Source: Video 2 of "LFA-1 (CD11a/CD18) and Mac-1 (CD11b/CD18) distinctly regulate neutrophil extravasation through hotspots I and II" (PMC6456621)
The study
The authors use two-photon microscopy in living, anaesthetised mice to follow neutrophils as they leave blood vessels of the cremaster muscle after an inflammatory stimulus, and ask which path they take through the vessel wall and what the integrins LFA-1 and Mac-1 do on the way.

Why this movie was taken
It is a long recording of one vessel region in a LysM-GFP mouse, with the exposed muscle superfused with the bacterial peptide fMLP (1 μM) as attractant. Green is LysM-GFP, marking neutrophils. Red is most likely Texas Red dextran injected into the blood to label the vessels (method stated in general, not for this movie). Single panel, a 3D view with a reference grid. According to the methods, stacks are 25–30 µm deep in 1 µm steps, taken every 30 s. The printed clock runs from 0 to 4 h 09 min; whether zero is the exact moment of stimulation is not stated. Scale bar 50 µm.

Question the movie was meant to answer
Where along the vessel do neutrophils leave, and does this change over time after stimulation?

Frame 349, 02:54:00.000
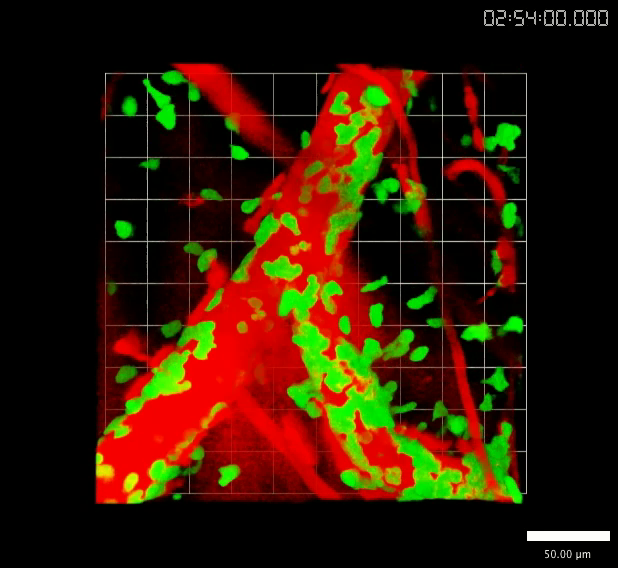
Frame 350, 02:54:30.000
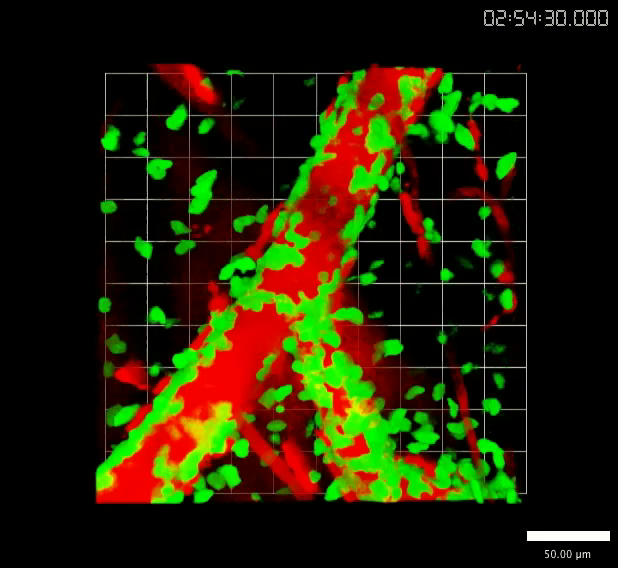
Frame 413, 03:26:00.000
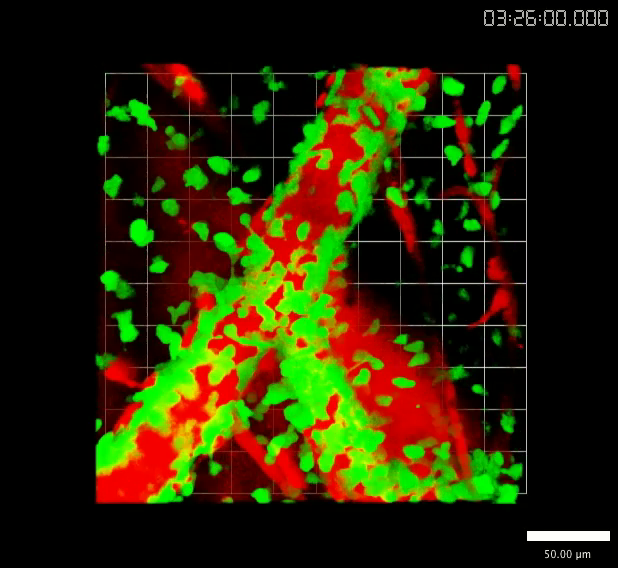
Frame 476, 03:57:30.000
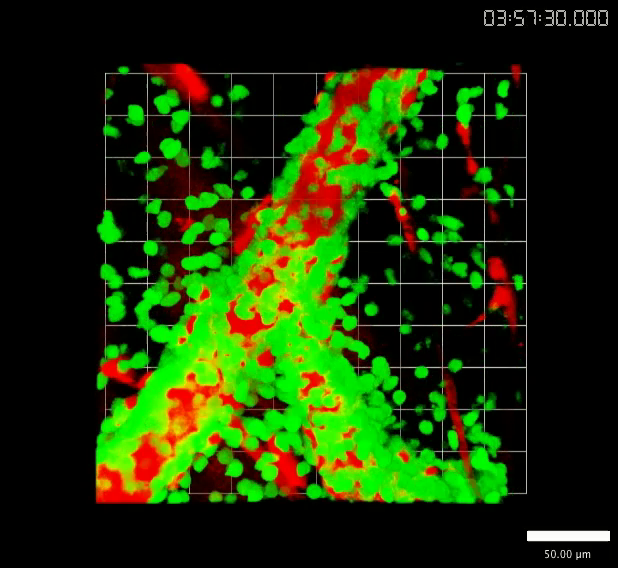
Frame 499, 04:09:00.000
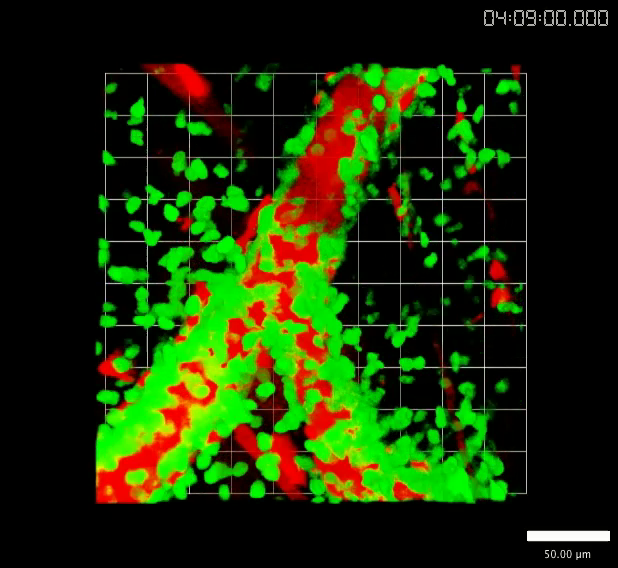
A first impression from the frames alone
A comb of side-by-side neutrophils emerges perpendicular to the wall during the largest plume. Seen: at 3:33 (frame 427) a row of finger-like neutrophils projects from this wall, nearly parallel to one another and spaced along it, while dextran outside is at its highest. Earlier exits were single cells or files through one point. Inference: many sites along the wall may be released almost together. The shared orientation could come from outward plasma flow through the openings, from muscle fibres or collagen, or from a steep attractant gradient. I know of no established rule that predicts such an ordered row, though I cannot exclude that it has been described.

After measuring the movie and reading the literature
One shared outward walk of neutrophils at a leak
In one four-minute episode beside a leaking vessel, 14 of 14 tracked neutrophils ended up farther from the wall, forming a brief side-by-side row, but their alignment was ordinary for that wall and no other plasma leak showed such uniform movement.

Three tests the idea needs cannot be run here: depth, wall and pericyte position, and fibres. Plume dependence could be tested and came out against a general rule.

The picture itself is real. In frames 425-428 about five to seven finger-shaped neutrophils, roughly 10-14 by 6-8 um, lie side by side outside the branch while leaked dextran rises from 70 to 198. The row is only roughly perpendicular, irregularly spaced, and clear for about two minutes rather than sixteen frames.

Its alignment is ordinary. On this wall 298 of 596 elongated cells point within 30 degrees of outward at any time; seven of eleven at frame 427 is unremarkable. The fraction is 44/81 in strong plumes and 169/357 in weak ones, with no difference under three wall fits. Shuffling angles gives a row as long in 77% of simulated movies. Some numbers lean the other way: 427 holds the most aligned cells with the first wall fit, order rises weakly with plume (p=0.06), and parallel neighbours slightly exceed chance across the late movie (p=0.02).

Movement is less ordinary, and my first draft missed this. In frames 424-431, 57 of 60 steps go outward, against 552 of 778 at other times; cells in two distant fields show no such bias, so it is not drift. All 14 tracks end farther out, against 118 of 146 (p=0.06), and a scan test shuffling whole tracks gives p=0.034. It is still one event, picked after looking. The other eight plume peaks show 52-76% outward steps, and 30 of 137 windows, some with little plume, have all tracks outward, mostly with fewer cells. Outward speed does not follow plume strength.

I therefore favour ordinary late-stage exit (65%): polarised cells crawling outward through merged exit sites, briefly in large number, with bright plasma sharpening their outlines. Near-synchronous release remains possible (20%). Shown are the row, the plume and the shared outward walk; that the cells had just crossed, and why, is inferred or untested. Nothing measured supports flow as the cause.

The source paper says exit sites merge and exit spreads widely by 120-240 minutes and plots it, but does not show this moment. The nearest paper, PMC5976979, used the same preparation and describes repeated local leakage with neutrophils attached in a row outside the leaking wall. What remains as new is one episode of near-uniform departure. The other movies opened do not reach the stage needed to repeat it.

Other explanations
1) Near-synchronous release along the wall, possibly with one leak opening (20%). For: 57/60 steps and 14/14 tracks outward while red rises from 70 to 198. Against: the other 8 plume peaks give 52-76% outward steps, including strong plumes at 414 (34/46), 417 (30/42) and 436 (29/40); overall the baseline is 71%; Fisher p by track is 0.06.
2) Plasma flow orients or pushes the cells (7%). For: timing of this one event; weak plume-order trend (p=0.06). Against: no dependence of speed, outward fraction (rho=0.02) or aligned fraction on plume.
3) Fibre guidance (4%). No fibre channel; left-field cells share no axis.
4) Tissue cells at another depth overlying the plume (3%). Not excluded by a render; the near-wall start and outward tracks make it unlikely for the upper fingers.
5) Stretching or drift (1%). Against: checks.

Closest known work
PMC5976979 (opened) is nearest: two-photon imaging of LysM-GFP cremaster with 1 uM fMLP and 70 kDa Texas Red dextran. It reports transient, local, repeated leakage, and says neutrophils at the leaking site 'were attached in a row at the outer surface of the weakened vessel'. Same: preparation, tracer, a row outside a leaking wall. Differs: cells attached to the wall; no measured orientation or shared outward walk.
PMC6456621 (opened): same movie; merged exit sites, no row measured.
PMC2649502 (passages opened): elongation and directional movement of transmigrated leukocytes toward a local attractant in cremaster; no row or plume in those passages.
PMC9672103, PMC3448630 (abstracts only): mast-cell-linked exit hotspots; pericyte gaps and low-matrix regions as exit routes.
Left as new: one episode of near-uniform outward movement away from a leaking wall.

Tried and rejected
The first two segmentations dropped isolated cells; the third detected the comb cells. The least-squares wall fit used scattered edge points, so alignment was repeated with robust and steep fits. Scan-axis stretching and drift were rejected. Plume dependence of speed, outward fraction and aligned fraction was not found. A binomial p=0.0003 for 25/25 steps is not used because steps from one cell are not independent. Regular spacing is not supported. The synthetic-rod check used only horizontal rods and is a weak control. Plume values before frame 200 are invalid because the view shifts. Cannot be run on this file: 3D depth, fibre and pericyte labels.

